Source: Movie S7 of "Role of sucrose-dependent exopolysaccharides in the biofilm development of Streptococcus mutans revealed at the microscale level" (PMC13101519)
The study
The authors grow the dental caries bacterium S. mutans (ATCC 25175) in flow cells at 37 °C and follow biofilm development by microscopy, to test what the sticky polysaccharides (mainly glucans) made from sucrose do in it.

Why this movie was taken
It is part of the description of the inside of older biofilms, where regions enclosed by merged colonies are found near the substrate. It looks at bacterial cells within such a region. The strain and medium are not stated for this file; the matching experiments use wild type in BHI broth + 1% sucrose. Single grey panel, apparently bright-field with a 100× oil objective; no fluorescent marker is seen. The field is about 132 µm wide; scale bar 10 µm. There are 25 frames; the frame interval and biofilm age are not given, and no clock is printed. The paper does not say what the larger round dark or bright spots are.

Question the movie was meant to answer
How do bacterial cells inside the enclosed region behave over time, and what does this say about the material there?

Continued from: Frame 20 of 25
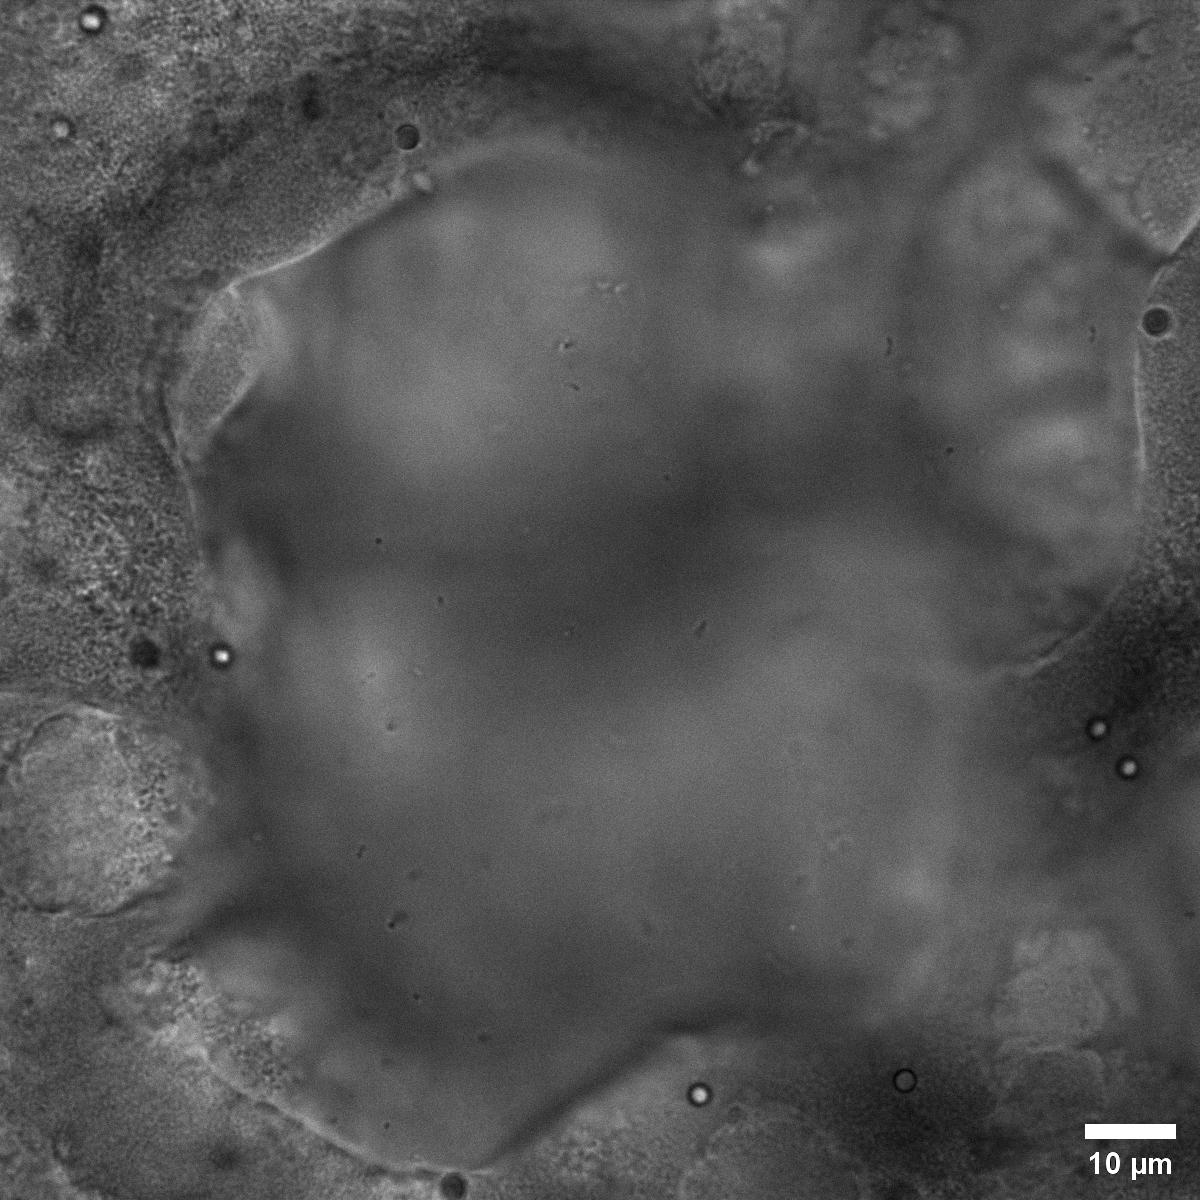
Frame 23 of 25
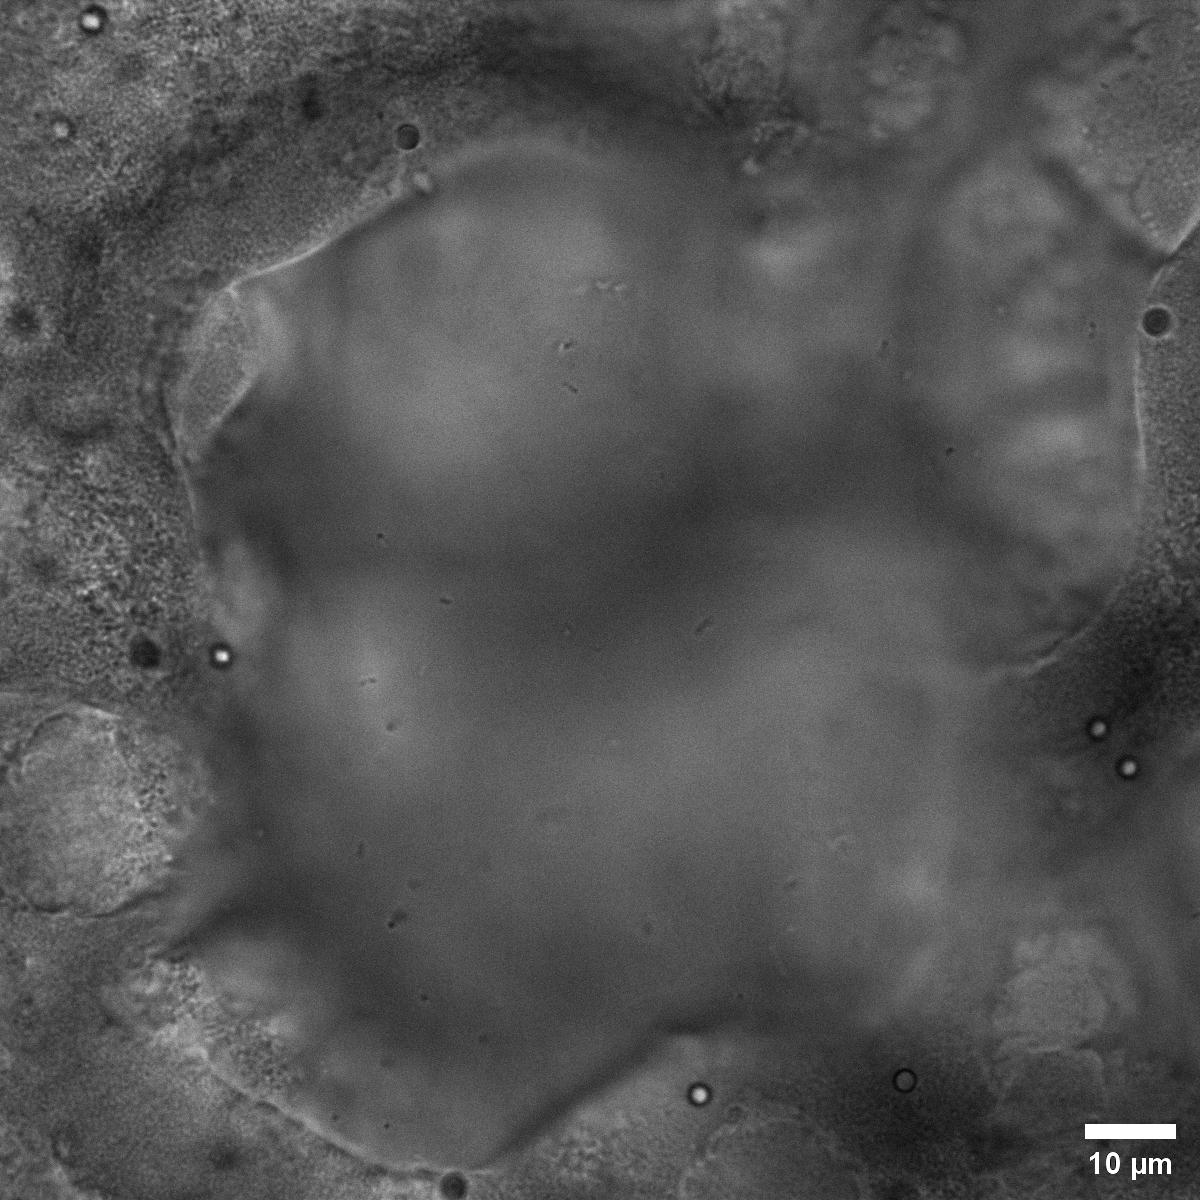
The cocci in the pocket are still tipping and bobbing individually, and one rotation can be followed stepwise. The dark dot below the isolated coccus in the left half lengthened into a steep oblique body, then swung nearer level, while its centre moved only about 0.5 µm. A pair tipping into the focal plane explains this more simply than growth. The two-lobed pair in the upper right shortened and partly blurred, and the cell right of centre has turned toward level almost on the spot.

Depth changes remain mixed: the pair in the left half that had faded has sharpened again as a nearly level two-lobed body, while the body above the lower-left cluster has stayed dark and steep throughout.

The largest step, about 0.8–0.9 µm in one interval, is by a cell near the lower wall, toward the pocket's centre. Other free cells took smaller steps in various directions, so a shared current is unlikely. This remains what thermal motion in a fluid would give.

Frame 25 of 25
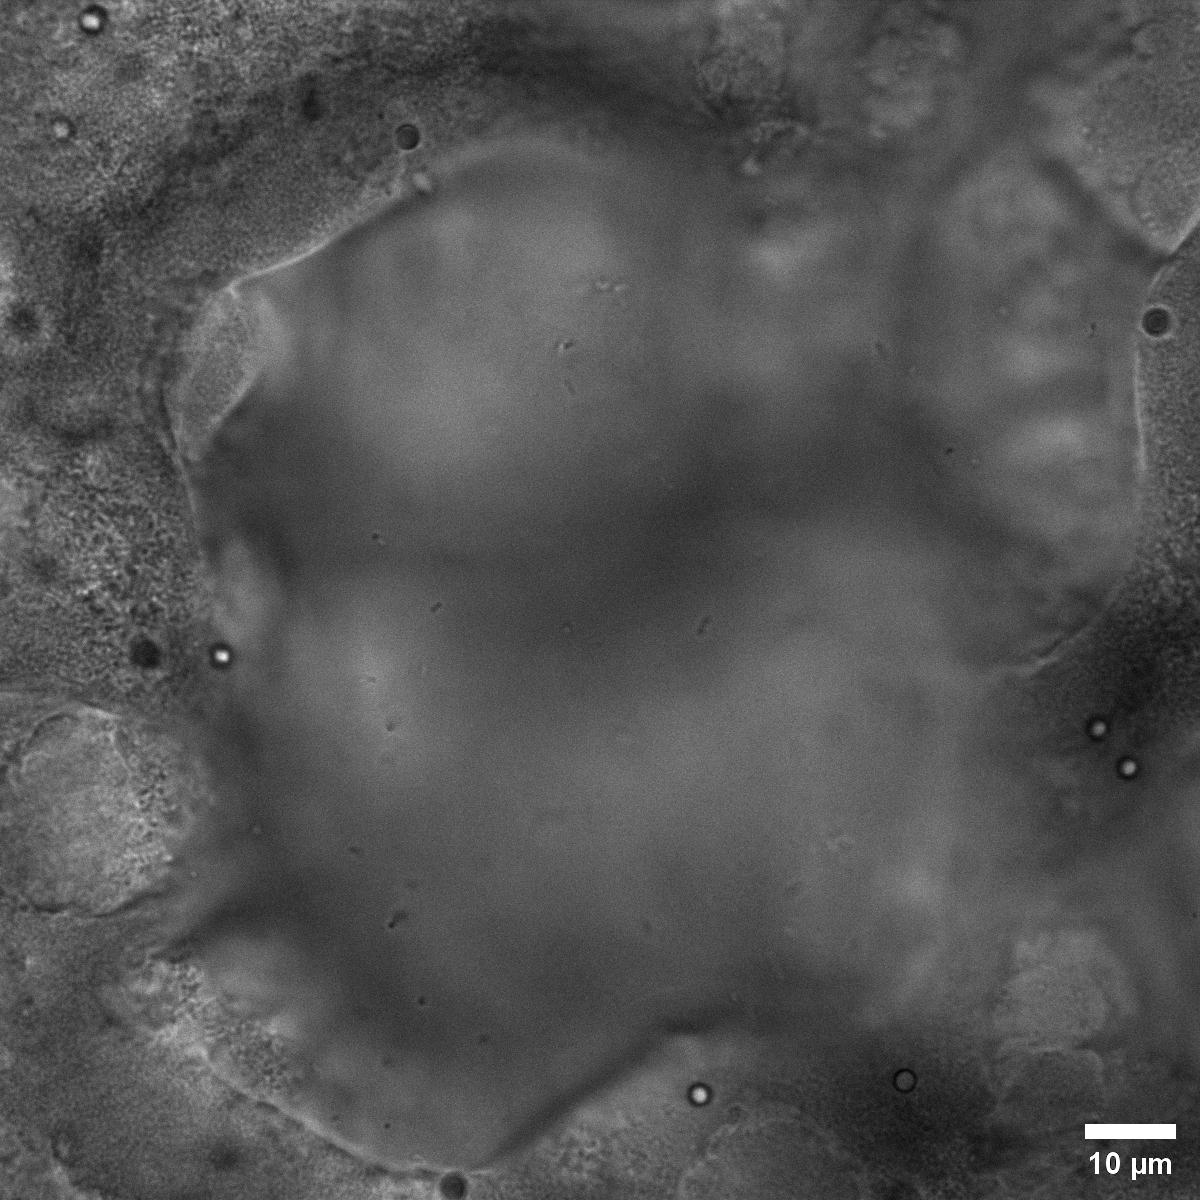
The free cocci end the movie still turning, moving in depth and wandering. The elongated pair below the isolated coccus in the left half has moved about 1.2 µm over the last two intervals, nearly all in one step, while swinging from nearly level to oblique. Most other tracked free cells also shift toward the left wall, by about 0.2–0.7 µm, although the cell right of centre hardly moves. A brief weak drift of the fluid is possible, but no such drift has lasted over the movie, so chance is as likely. The row beneath the upper pair has steepened and faded; since it was nearly level early on, it has turned through roughly 70–80°. No clear division appears in 25 frames.

Overall, the free cells behave like passive particles diffusing in a liquid: their mean squared displacement grows in proportion to the number of intervals, about 0.12 µm² each, with no levelling off of the kind cages would impose. The unmoving specks are probably attached to the substrate. Without the frame interval, the liquid could be watery or thickened by dissolved polysaccharide.

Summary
Merged colonies of *S. mutans* enclose a pocket about 100 µm across, with walls of packed cells that keep the same outline from frame 1 to frame 25.

The sparse cells inside form two groups. The upper pair, the cluster near the lower-left wall and several single specks never move measurably. The others step by about 0.2–0.5 µm per interval, turn, and bob through the focal plane. Pairs shrink to dots and lengthen again (frames 7–9, 12–13, 14–15, 20–23), best read as tipping; the row beneath the upper pair turns through roughly 70–80° between frames 4 and 25. Neighbours move independently.

The small steps add up. Most tracked mobile cells end about 1–2 µm from where they started, and their mean squared displacement rises in proportion to elapsed intervals (about 0.12 µm² per interval for at least ten intervals), without the plateau expected of caged cells. No clear division or swimming is seen, so the motion looks passive and thermal.

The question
Largely answered. Free cells show Brownian translation, rotation and movement in depth, so the space they occupy behaves as a liquid, not as packed cells or a cell-gripping gel. This agrees with the study's own term for such places: a companion movie's title calls them liquid regions, formed as contacting neighbouring colonies buckle. From other work, intact *S. mutans* biofilm is solid-like, with a storage modulus near 32 kPa (PMC4327733); by my estimate an elastic gel gripping a coccus would have to be softer than about a thousandth of a pascal to allow these excursions.

The viscosity stays unknown. By my estimate, water would give these steps if frames were roughly 0.05–0.1 s apart; one-second intervals would mean a liquid some 15–20 times thicker, perhaps from dissolved glucan. A mesh with pores much wider than the cells is not excluded.

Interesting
1. Motionless and mobile cells share the pocket. The motionless ones may be cells left glued to the substrate by glucan when the colonies lifted; in the companion movie, chains remain sharp in the plane near the glass beneath blurred, lifted colonies. Some could be debris. I am confident of the two groups, less so of the cause. Focal stacks, a DNA stain, and dextranase or mutanase treatment would test it.

2. No lasting flow is detected in the pocket. Some cells, such as the isolated coccus in the left half and the pair in the upper right, end 1.5–2.5 µm nearer the left wall, but a cell in the lower right moves about 2 µm the other way, and the average drift is not distinguishable from zero. Medium flowing outside therefore seems not to stir the pocket at this scale; whether small molecules exchange is not shown. Tracer dye or beads, timed, would test it.

3. The free cells are sparse, mostly singles or pairs, and show no clear exchange with the sharp-edged walls. They may have been trapped as colonies merged, or shed later. The pattern is moderately certain; its origin is a guess. Imaging from before closure, with viability and labelled-glucan staining, would test it.

